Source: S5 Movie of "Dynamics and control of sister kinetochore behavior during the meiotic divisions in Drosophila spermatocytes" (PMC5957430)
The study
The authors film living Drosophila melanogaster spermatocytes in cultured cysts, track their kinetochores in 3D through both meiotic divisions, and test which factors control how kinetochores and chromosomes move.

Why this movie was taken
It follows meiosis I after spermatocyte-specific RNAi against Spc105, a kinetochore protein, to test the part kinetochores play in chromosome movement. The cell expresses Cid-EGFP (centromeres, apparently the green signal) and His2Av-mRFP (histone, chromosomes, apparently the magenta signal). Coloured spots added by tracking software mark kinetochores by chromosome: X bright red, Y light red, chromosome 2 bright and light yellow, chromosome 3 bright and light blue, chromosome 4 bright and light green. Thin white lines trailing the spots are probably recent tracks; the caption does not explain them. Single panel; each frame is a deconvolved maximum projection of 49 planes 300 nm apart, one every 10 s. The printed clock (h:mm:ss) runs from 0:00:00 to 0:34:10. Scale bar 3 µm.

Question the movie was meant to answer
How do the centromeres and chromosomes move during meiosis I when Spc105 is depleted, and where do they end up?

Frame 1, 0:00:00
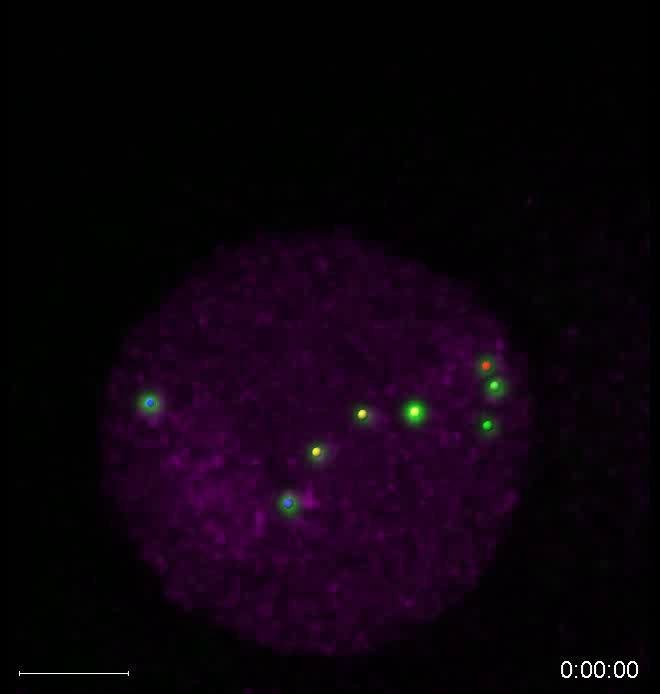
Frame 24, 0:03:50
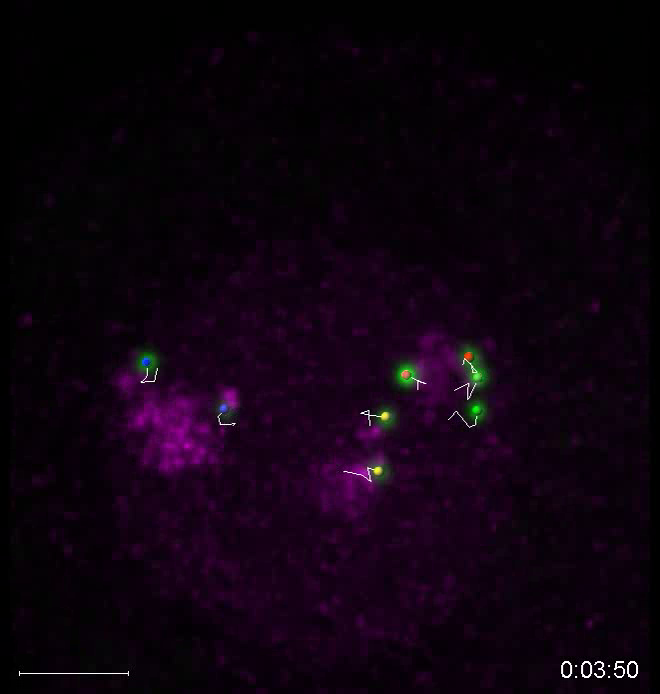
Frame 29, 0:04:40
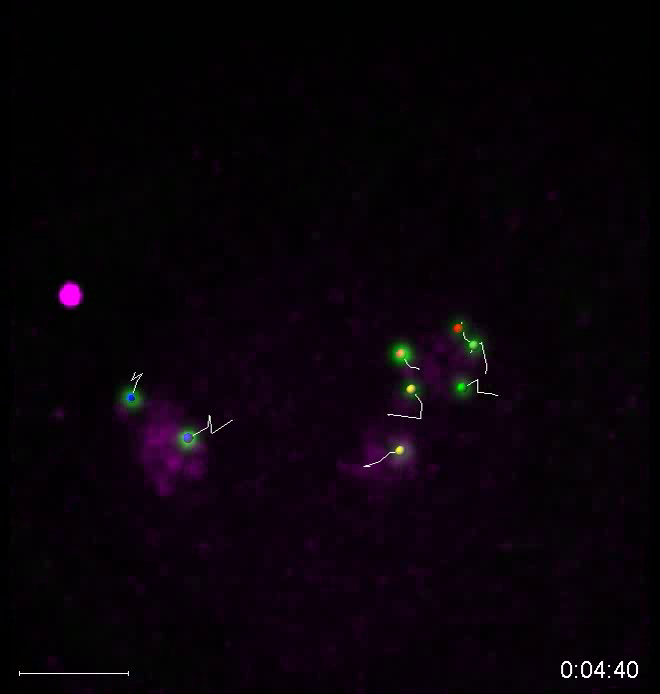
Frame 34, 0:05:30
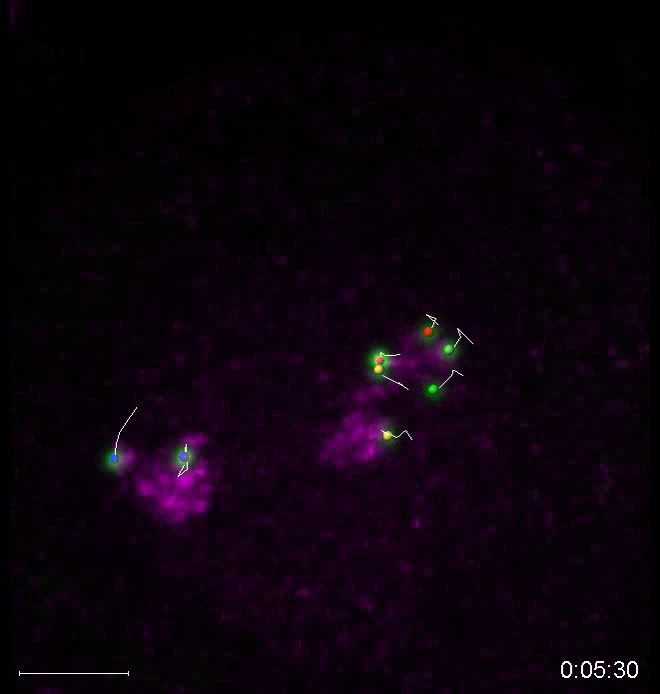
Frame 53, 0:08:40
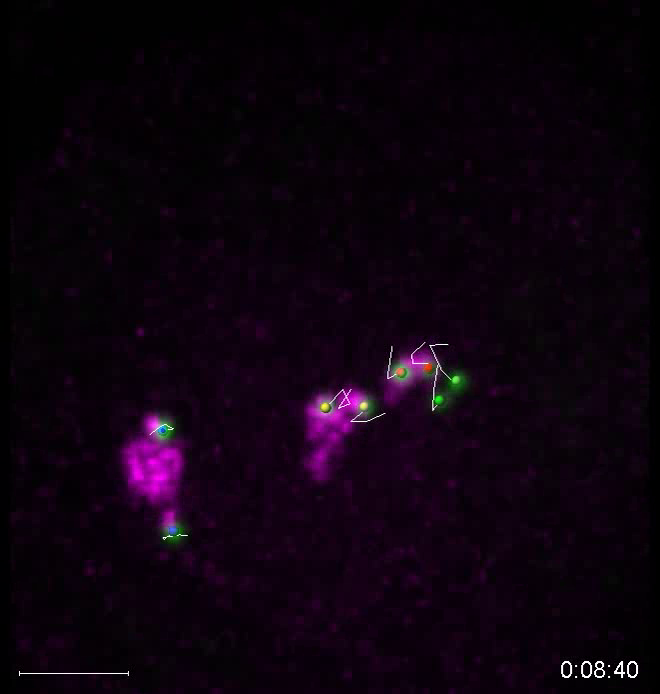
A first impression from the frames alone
No sister centromere splitting is visible despite Spc105 depletion. Each homolog still shows one Cid focus at 34:10, giving eight foci as at 0:00, even though chromatin has loosened and chromosome 2 homologs lie 2.6 to 2.9 µm apart. In Drosophila oocytes, other work reports that loss of SPC105R impairs sister centromere co-orientation and lets sister centromeres separate in meiosis I. If the lack of splitting here is real, male meiosis may hold sister centromeres together without Spc105, or without tension on them. Incomplete knockdown, the size of the tracking markers and the resolution limit could all hide small splits.

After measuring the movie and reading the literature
Sister centromeres stay paired in males without Spc105
In one filmed fly sperm-forming cell depleted of the kinetochore protein Spc105, none of eight sister-centromere pairs came visibly and lastingly apart during the first meiotic division, unlike in fly eggs; the source paper already reports this from 18 cells.

In normal meiosis I the two sister centromeres of each chromosome act as one, so that homologs part and sisters stay together. In Drosophila eggs this needs the kinetochore protein Spc105R: without it, centromere foci rise from about 7 to 11. Does the same happen in males?

In this one depleted spermatocyte, no lasting split was seen in 8 of 8 sister pairs. Eight foci are present at the start and eight marked foci at 34:10, four in each half. Because markers hide the centres, I fitted the surrounding halo in frames 141-206: median elongation was 1.08-1.20. Synthetic splits of 0.41-0.55 um were always detected; 0.3 um or less mostly was not, and wider splits with the marker on one sister escaped this fit. A search of all frames for an unmarked second spot found none, but recovered only 21-37 of 51 injected spots, an optimistic rate. An earlier, unreliable version had 2 hits, both between crowded neighbours. As a positive case, split sisters are obvious in the tef movie.

Some results point the other way. 29 of 347 focus-frames exceeded an elongation of 1.4, four with clean fits, and the Y and chromosome 4 foci look oval late in the movie. More tellingly, the paper reports transient splitting in 58% of 128 dots during exit from meiosis I after depletion, against 28% of 112 in controls. So the pairs are looser, but not persistently apart. That the oval foci here are such 'breathing' is inference.

The best explanation is that Spc105 is not essential for sister pairing in male meiosis I. Its support is mainly the paper's: 18 depleted cells with normal dot numbers, and normal numbers also in mnm and snm backgrounds. Weak knockdown is unlikely, since Mis12 and Bub3 recruitment and kinetochore jumps were lost, though I found no residual Spc105 measurement. The movie does not test whether a physical tie or mere lack of pulling keeps sisters close; univalent sisters in tef and mnm separate widely when bi-oriented. No other supplied movie shows Spc105 depletion, so repetition is untested here.

The finding is real, its reading is supported, and it is already stated, counted and discussed in the source paper, and cited by a later oocyte study. Nothing is left as new.

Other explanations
1. Incomplete knockdown: about 0.10. For: RNAi, and no residual Spc105 level found in what I read. Against: Mis12, Bub3, checkpoint timing and jumps lost; authors call it unlikely.

2. Sisters unlinked but adjacent because nothing pulls them: about 0.2, overlapping with the main explanation. For: wide splits in tef and mnm occur in bi-oriented univalents and widen at or after anaphase onset (Fig 7), and in tef they later close; colcemid suppresses M II separation. Against: after SPC105R loss in oocytes, foci stay separated when the spindle is disrupted; this is eggs, not males.

3. Hidden by markers or resolution: low for lasting splits of about 0.4-0.55 um in frames 141-206; not excluded for brief, small, axial, or short wide splits.

4. MNM/SNM homolog conjunction compensates: under 0.05; dot numbers stayed normal in Spc105 RNAi with mnm (n = 18) or snm (n = 25).

5. Sex difference arises from the oocyte metaphase I arrest or separase timing: about 0.5 as the reason for the difference; proposed in both papers, untested here.

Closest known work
PMC5957430 (source, opened): nearest, and identical: same cells, same conclusion, more cells, same contrast to oocytes. Nothing is left as new.

PMC6581285 (opened): oocytes; separation after SPC105R loss depends on separase; it cites the source's male result and suggests that separase may not be active until anaphase in males.

PMC4608789 (opened): oocytes, 11.1 foci after Spc105R loss against 7.0 in wild type; opposite outcome.

PMC4847790 (opened): males; sister individualisation for meiosis II does not need separase; no Spc105 loss in the passages read.

PMC10721191 and PMC3715423: abstract openings only.

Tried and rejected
Fixed-threshold blob counting merged crowded foci (frame 60). High ratios at 3a frame 178 and 3b frames 182-184 were not accepted as splits because the linker slipped off the focus around those frames. Focus-frames with a neighbour nearer than 26 px were dropped, which removes many Y and chromosome 4 frames. The first search for unmarked spots over-counted markers and was not relied on; its tef comparison (7-14 green maxima per frame) was too noisy to use. The improved search has only moderate, optimistic sensitivity.

